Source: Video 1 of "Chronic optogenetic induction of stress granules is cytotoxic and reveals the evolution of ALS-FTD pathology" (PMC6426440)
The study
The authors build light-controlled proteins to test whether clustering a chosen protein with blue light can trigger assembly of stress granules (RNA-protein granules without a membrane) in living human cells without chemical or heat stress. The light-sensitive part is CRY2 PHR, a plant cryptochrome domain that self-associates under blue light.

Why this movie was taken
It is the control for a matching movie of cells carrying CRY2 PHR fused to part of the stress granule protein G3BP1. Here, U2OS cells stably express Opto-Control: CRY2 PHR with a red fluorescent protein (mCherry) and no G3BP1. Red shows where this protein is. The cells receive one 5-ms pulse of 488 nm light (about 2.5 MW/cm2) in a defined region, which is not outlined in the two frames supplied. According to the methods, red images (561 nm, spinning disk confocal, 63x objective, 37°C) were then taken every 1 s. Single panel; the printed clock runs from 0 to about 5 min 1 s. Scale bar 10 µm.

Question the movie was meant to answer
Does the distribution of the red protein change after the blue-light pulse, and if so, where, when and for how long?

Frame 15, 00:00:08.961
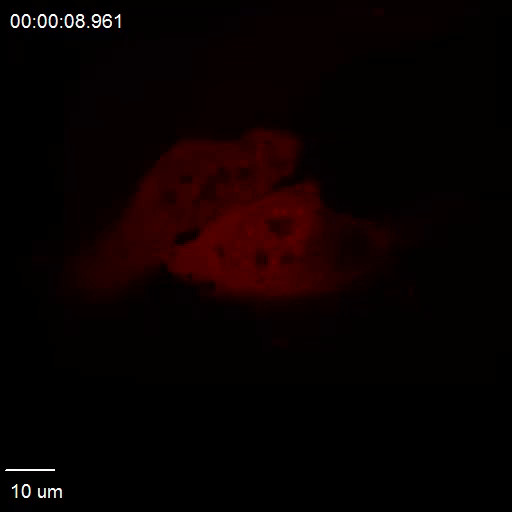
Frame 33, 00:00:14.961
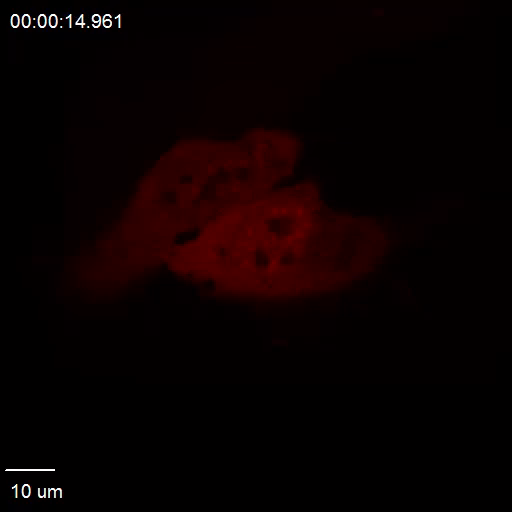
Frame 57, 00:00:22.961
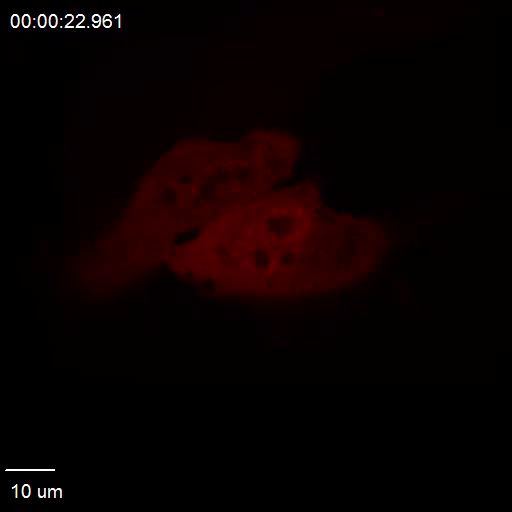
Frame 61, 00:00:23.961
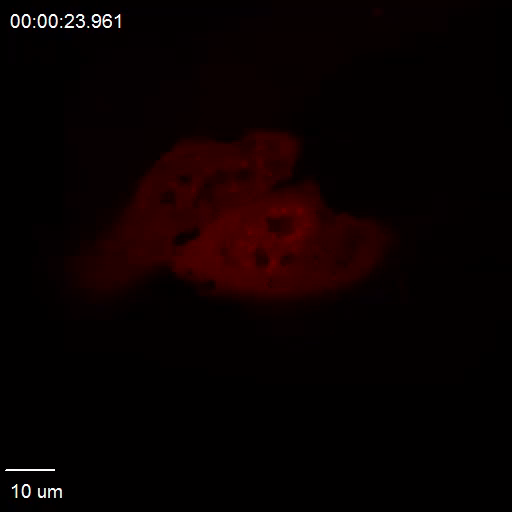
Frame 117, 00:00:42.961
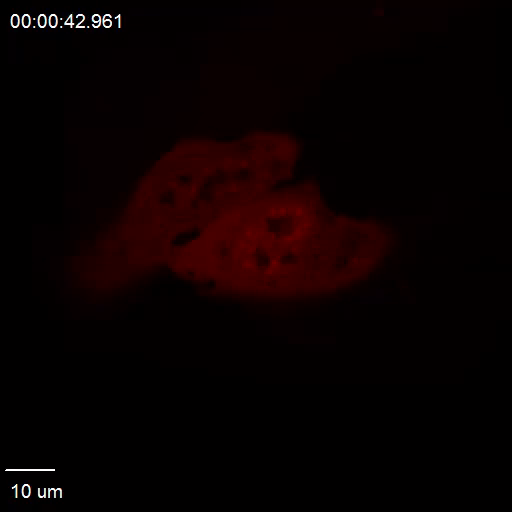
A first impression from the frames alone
CRY2 PHR without G3BP1 forms visible clusters only in the probable nucleus, not in cytoplasm of similar mean brightness. Seen: before the pulse the fusion looks about equally bright in the zone around the nucleoli and in the cytoplasm. From the first post-pulse frame, puncta appear among the nucleoli of both cells while the outer cytoplasm stays smooth. None appears in the pulsed end, which probably received the most light, even as unbleached fusion flows back in. Established: CRY2 clustering depends on concentration. Inference: equal mean signal but unequal clustering suggests that nuclear crowding, chromatin, RNA or a binding partner lowers the threshold there. The domain is then not an inert backbone, which matters for reading any nuclear signal from CRY2 fusions.

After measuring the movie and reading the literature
Light-clustering plant protein clumps visibly only in nuclei
In the one control movie, a blue flash made a light-sensitive plant protein form spots for several minutes in the nuclear zone of both cells (2 of 2), while cytoplasm of similar brightness stayed almost smooth at the resolution of this compressed video.

First the limits: the decisive tests cannot be run. The movie has no nuclear marker, light-insensitive mutant, calibrated concentration or raw z-stack, and it shows two cells. The exclusion of the pulsed end also fails: it lost about 69% of its signal and was textured before the pulse.

What is seen is still clear. In 2 of 2 cells, puncta appear around the nucleolus-like bodies in the first image after the pulse. The area more than 15% above its surroundings rises from 0 to about 15% in the lower nucleus and from 0.3 to about 12% in the upper, and is near baseline about three minutes later. Cytoplasm away from edges stays at or below about 2%, although its mean brightness is similar or slightly higher. The same measure finds the cytoplasmic clusters of Video 2, 0.7 to 20.3%, so it is not blind in cytoplasm. Among overlapping windows, 27 of 39 nuclear and 1 of 15 outside gained more than 5 points.

Bleaching gives an independent clue to location. Around the lower cell's nucleolus-like bodies, bleached protein spreads outside an ellipse but hardly inside: at the left edge 0.97 inside and 0.80 outside by f181-239. The bottom edge agrees; the right edge, next to the pulse, shows no clear step. The upper cell was not bleached and is called nuclear by resemblance only.

The puncta are therefore real light-evoked changes that favour the nucleus at this resolution. Why is untested. Cytoplasmic clusters may be too small or mobile to see, or free concentration may differ despite equal mean signal. Compression hides detail before the pulse but does not easily explain later fading. Decay times depend on the measure used.

No other movie repeats this control. One Video 2 nucleus has long-lived spots at low signal, but one is faintly present beforehand. Fixed Opto-Control panels under weaker light show no bright nuclear puncta.

The paper mentions 'a modest amount of nuclear and cytoplasmic clusters' for this movie, so nuclear clustering is not new. Figure 1b shows these cells but enlarges only cytoplasm. The nearest outside paper, PMC5482817, describes nuclear and cytoplasmic clustering of stronger CRY2 modules, nuclear accumulation of CRY2olig, and no remarkable clustering of wild-type CRY2PHR-mCherry.

What is left is small: a measured nuclear preference of the wild-type module in two cells. A lower nuclear threshold is inference. It is a useful caution for nuclear CRY2 controls.

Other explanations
1. Cytoplasmic clusters form but are too small, mobile or blurred to see: 0.35 (overlaps with a real difference in visible size). For: source text; compressed single plane. Against: Video 2 cytoplasmic clusters are found with the same measure; Figure 1b cytoplasmic inset is smooth.
2. Free concentration differs although mean signal matches (cell thickness, organelles): 0.25. For: CRY2 clustering depends on concentration. Against: slightly brighter cytoplasm stayed smooth. No calibration.
3. Pre-existing nuclear texture revealed by the codec: 0.08. For: coarse pre-pulse frames; nucleoli also sharpen. Against: starts at the pulse and fades across later refreshes.
4. Perinuclear cytoplasm: 0.05 for the lower cell, less certain for the upper. Against: left and bottom exchange barrier, nucleolus-like bodies. For: no nuclear marker, no clear barrier on the right.
5. Response to light damage: 0.07. For: very strong pulse, no light-insensitive mutant. Against: unbleached upper cell responds too.

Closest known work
PMC5482817 (opened; nearest outside paper): HeLa, 1 s blue light. Same: mCherry CRY2 modules cluster reversibly in nuclei; CRY2olig accumulates at speckle-like nuclear sites. Differs: those modules also cluster in cytoplasm, and wild-type CRY2PHR-mCherry was the exception without remarkable clustering.
PMC6426440 (source, opened): reports nuclear and cytoplasmic Opto-Control clusters without comparing them.
PMC8597291 (opened): mCherry-Cry2 alone gave no optodroplets in NIH3T3.
PMC12661439 (opened; passages only): concentration-dependent AtCRY2 oligomers.
PMC5601944 (opened; the compartment words occurred only in references): CRY2 interaction interfaces.
PMC9098493 (abstract only): CRY2 photobodies in plants.
From memory, not found: CRY2 photobodies in mammalian nuclei; a lead only.
Left as new: visible nuclear preference of the wild-type module at similar mean brightness, in 2 cells.

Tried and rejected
Band-pass peak counts rejected: they respond to nucleolar holes, edges and vesicles; replaced by excess over a local median, then edge-free regions, sliding windows and a Video 2 positive control. Pulsed end as evidence of absence: rejected. Video 4 as a repeat: rejected, nucleus not identifiable. Not possible here: nuclear marker, light-insensitive mutant, calibrated concentration, raw z-stacks. Searches found no direct nucleus-versus-cytoplasm threshold study; coverage is incomplete.

